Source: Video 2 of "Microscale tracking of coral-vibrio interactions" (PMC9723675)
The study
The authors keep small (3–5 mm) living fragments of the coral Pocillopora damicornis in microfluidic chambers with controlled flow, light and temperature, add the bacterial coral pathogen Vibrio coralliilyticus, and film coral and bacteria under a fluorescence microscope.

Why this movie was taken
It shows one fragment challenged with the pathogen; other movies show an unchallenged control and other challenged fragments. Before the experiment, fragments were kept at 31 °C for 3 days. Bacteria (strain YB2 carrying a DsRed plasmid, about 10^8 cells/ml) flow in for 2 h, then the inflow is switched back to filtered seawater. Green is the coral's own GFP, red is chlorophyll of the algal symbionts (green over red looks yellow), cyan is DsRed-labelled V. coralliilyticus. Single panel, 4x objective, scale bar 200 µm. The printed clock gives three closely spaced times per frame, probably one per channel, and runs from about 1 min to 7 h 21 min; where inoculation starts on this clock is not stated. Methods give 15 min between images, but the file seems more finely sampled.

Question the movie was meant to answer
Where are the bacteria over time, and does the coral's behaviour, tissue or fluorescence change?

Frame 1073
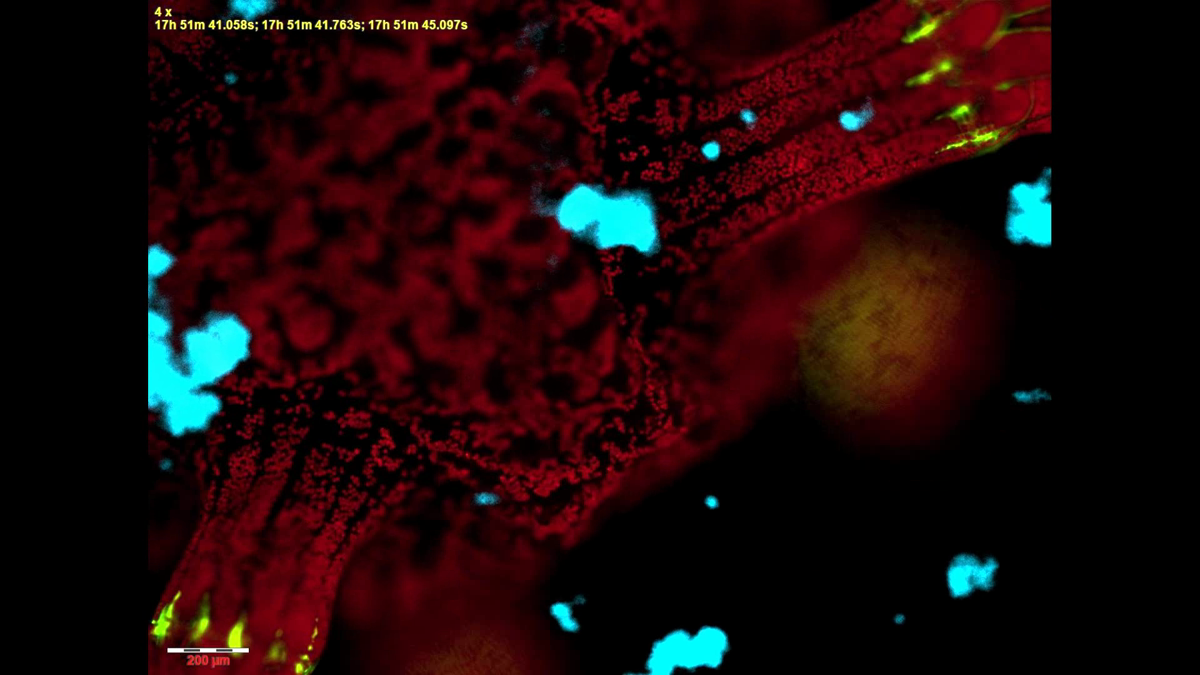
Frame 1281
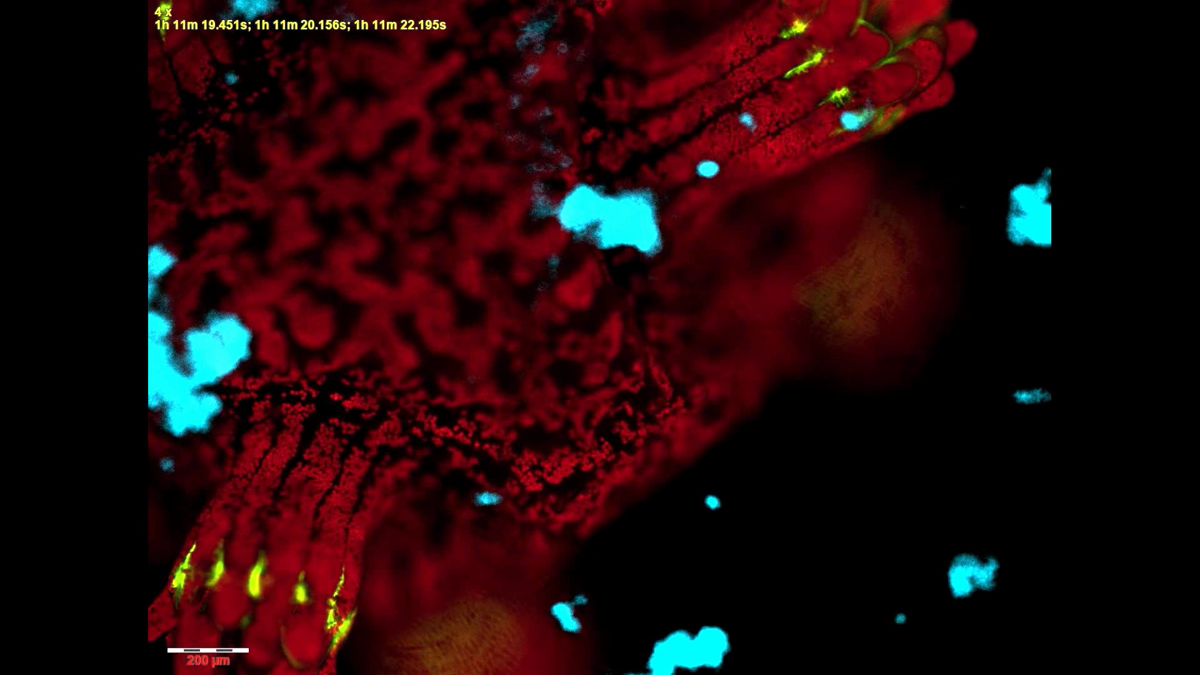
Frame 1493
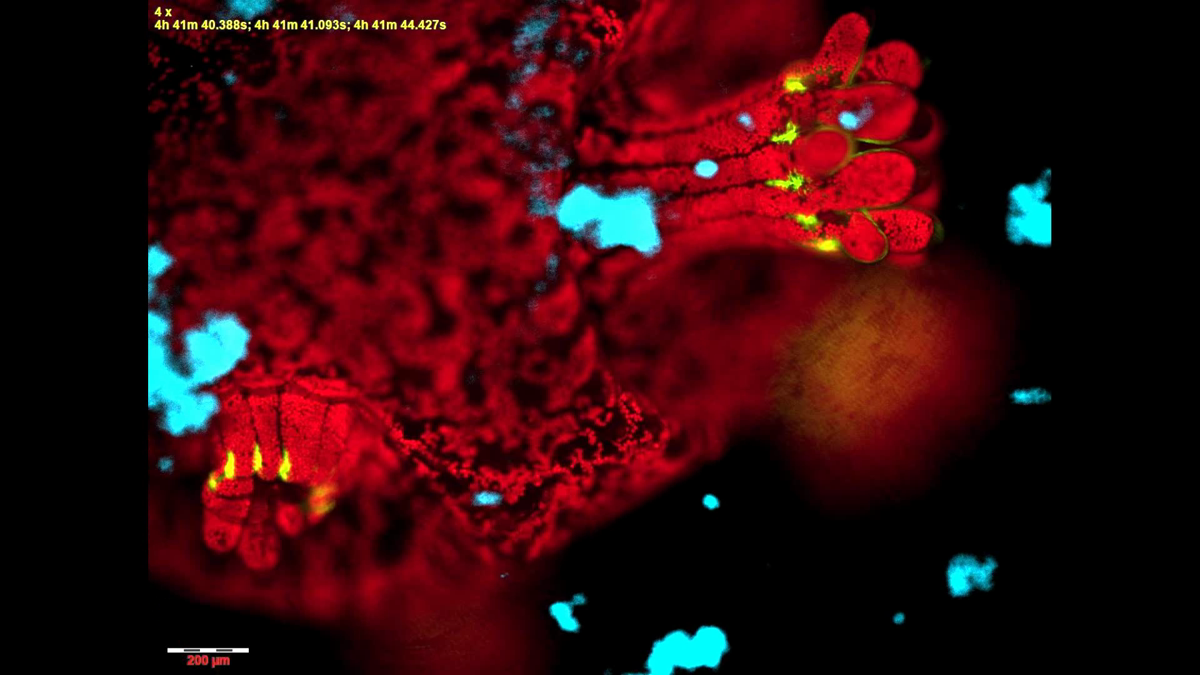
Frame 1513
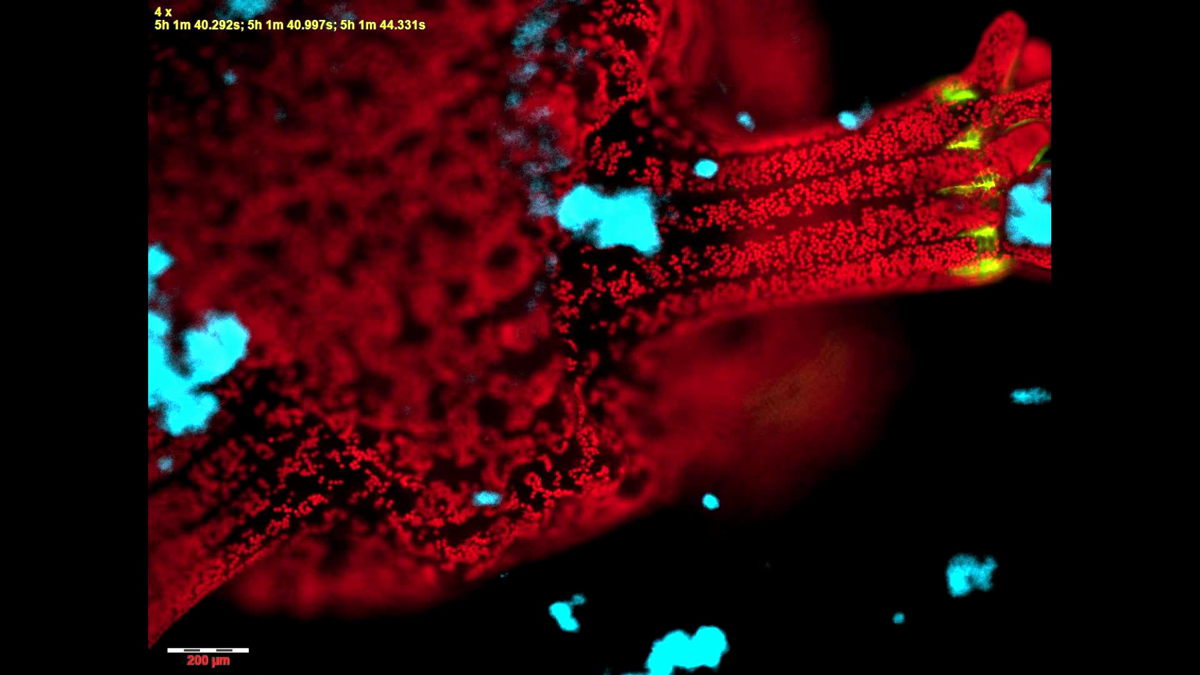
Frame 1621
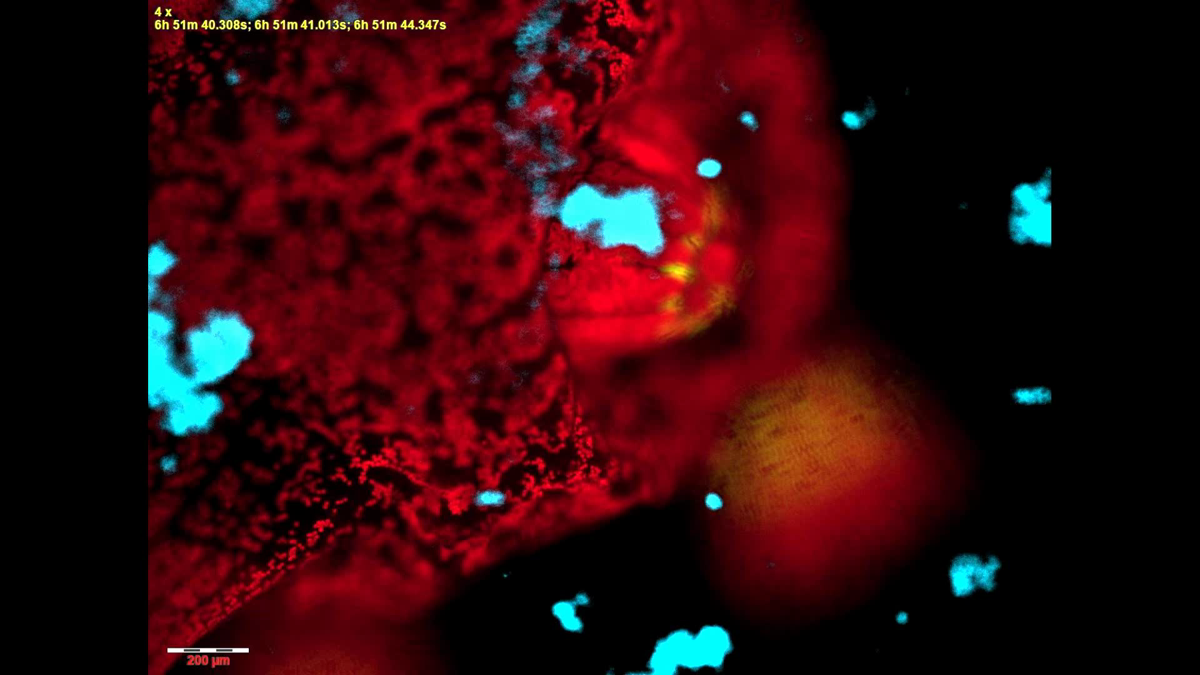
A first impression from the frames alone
A DsRed trail regrows in the furrow that bacteria occupied during inoculation, many hours after it looked clear. Seen: bacteria patch this furrow during inoculation, and the patches fade by about 2h31. Faint specks appear there by about 16h01. They become a trail of several hundred micrometres, partly ring-like, that persists and gains cover to the end. The timing, place and gain are firm. Inference: a few survivors in a sheltered furrow may found a second bacterial population, which would make visible clearance a misleading endpoint. Ring shapes could be bacteria outlining small surface bumps, mucus pockets or host cells. Growth on the chamber above the furrow, slow focus drift or re-trapping of cells shed by the nearby mass are not excluded.

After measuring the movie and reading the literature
Bacterial trail regrows, but fixed to the chamber
In one coral fragment, a trail of pathogen that had faded below detection comes back about 9 hours later in nearly the same place and brightens to the end, but all 16 of its patches stay still while the coral moves underneath, so it probably sits on the chamber window or in mucus stuck to it and not on coral tissue.

The untested part comes first. There is no z-stack, raw intensity or growth reporter, so this report can say where the signal sits relative to the moving coral, but not whether its support is glass or static mucus, nor prove cell division.

During the two-hour inoculation, labelled Vibrio gathers in a line beside the base of the side polyp. After the switch to clean seawater the line fades, and from 3.7 to 10 h it cannot be told from background. It then returns: 16 of 16 patches reappear between 11 and 24 h, and 14 of 16 lie in the 2h11 footprint. By the end about 42% of the upper box is above threshold, while a coenosarc reference stays at zero. The clock restarts late in the file, so the movie covers about 27.8 h.

Changes in channel timing give no step in the trail. Sharpness of a chamber mass is nearly level while the trail brightens about eightfold. Focus drift before 18 h may still affect the apparent onset.

Motion changes the biological reading. All 16 patches stay with the chamber flecks, while 25 of 25 coral tiles move, by 9-18 pixels RMS in three measured patches. The rings are equally still as tissue passes by. This speaks against growth on furrow tissue and against rings outlining host cells. It was tested only from about 19 h on.

The cause is less certain. Early signal doubling of about 1.8 h per patch and the old footprint fit growth from cells left behind. But the two patches beside the mass appear first, and onset tends to follow distance, though not significantly (rho 0.40, p 0.12). Effluent of an asymptomatic fragment also holds about a million cells per ml. Recruitment is therefore a serious rival. Off the coral only 3 of 7 chamber patches rise, and two dim. New patches appear over dark background in 2 of 2 other challenged movies, but some fluctuate. No second asymptomatic movie is available.

The paper says bacteria were no longer visible on the coral surface of asymptomatic fragments within 2-4 h. Its figure of this fragment ends at 14.5 h, and its fluorescence plot covers another kind of case. The late return is not reported in what I read, and does not contradict that claim. A sister paper on this system describes bacterial films and notes vibrio biofilm on inanimate surfaces. The lesson is practical: in this chamber, late DsRed is not necessarily on the coral, and motion relative to the tissue shows which.

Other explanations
1. Spread, or re-trapping of cells shed by the nearby mass or carried in the effluent: about 24%. For: the two patches nearest the mass appear first; onset against distance has Spearman 0.40. An asymptomatic fragment's effluent still holds about 10^6 cells/ml. Against: that trend is not significant (p = 0.12, n = 16), the far patch 152 px away appears at 13.7 h, before ten nearer ones, and the pattern follows the old footprint.

2. Growth on coral tissue in a sheltered furrow (the first reader's idea): about 7%. For: the trail overlies the furrow region. Against: 16 of 16 patches do not move with the coral (also 8, 9, 11).

3. Focus, gain or display change as sole cause: about 5%. For: raw edge gradients on chamber objects rise until about 18 h, and some normalised values also change early, so focus may shift the apparent onset; symbiont detail in red also changes. Against: later sharpness is nearly level and timing changes give no step.

4. Red bleed-through or autofluorescence: about 2%. Slope ~0.13 was subtracted and the reference stays flat.

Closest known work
Nearest opened: PMC6462045 (passages around search words). Same platform, coral and DsRed YB2 strain; a bacterial mucus film on the coral after night inoculation, and the statement that vibrios form biofilms on living and inanimate surfaces. What is left as new: in one asymptomatic fragment, loss below detection, then return on the old footprint, fixed to the chamber.

PMC5910561 (passages): same platform; biofilms named as a symptom; no regrowth in those passages.

PMC11837519 (passages): V. coralliilyticus biofilm formation is under quorum-sensing control; a genetic study.

Not opened, abstract or opening only: PMC12844980, S. aureus coverage in flow with growth, exodus and regrowth, the same general kind; PMC4672067, Vibrio tapetis biofilm on glass within 24 h; PMC4785229, coral-on-a-chip imaging.

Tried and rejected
Phase correlation of coral texture was noisy; replaced by scored template matching.

A whole-frame cyan-difference map called over 100,000 "new" pixels in the DsRed-free control; replaced by a dark-background test, which leaves little area in the control.

Testing whether the inoculation-era patches were already fixed to the chamber failed, because the coral was almost still.

My first draft cited the topmost patch coming up early as evidence against spread from the mass. The patch-by-patch test shows the two patches beside the mass come first, so that argument was withdrawn and the spread rival raised from 12% to 24%.

My first draft also used chosen flecks as examples of growth off the coral; an unselected count gives 3 of 7 rising.

Box-sum rates were noisy near background. Ring spacing was not measured.

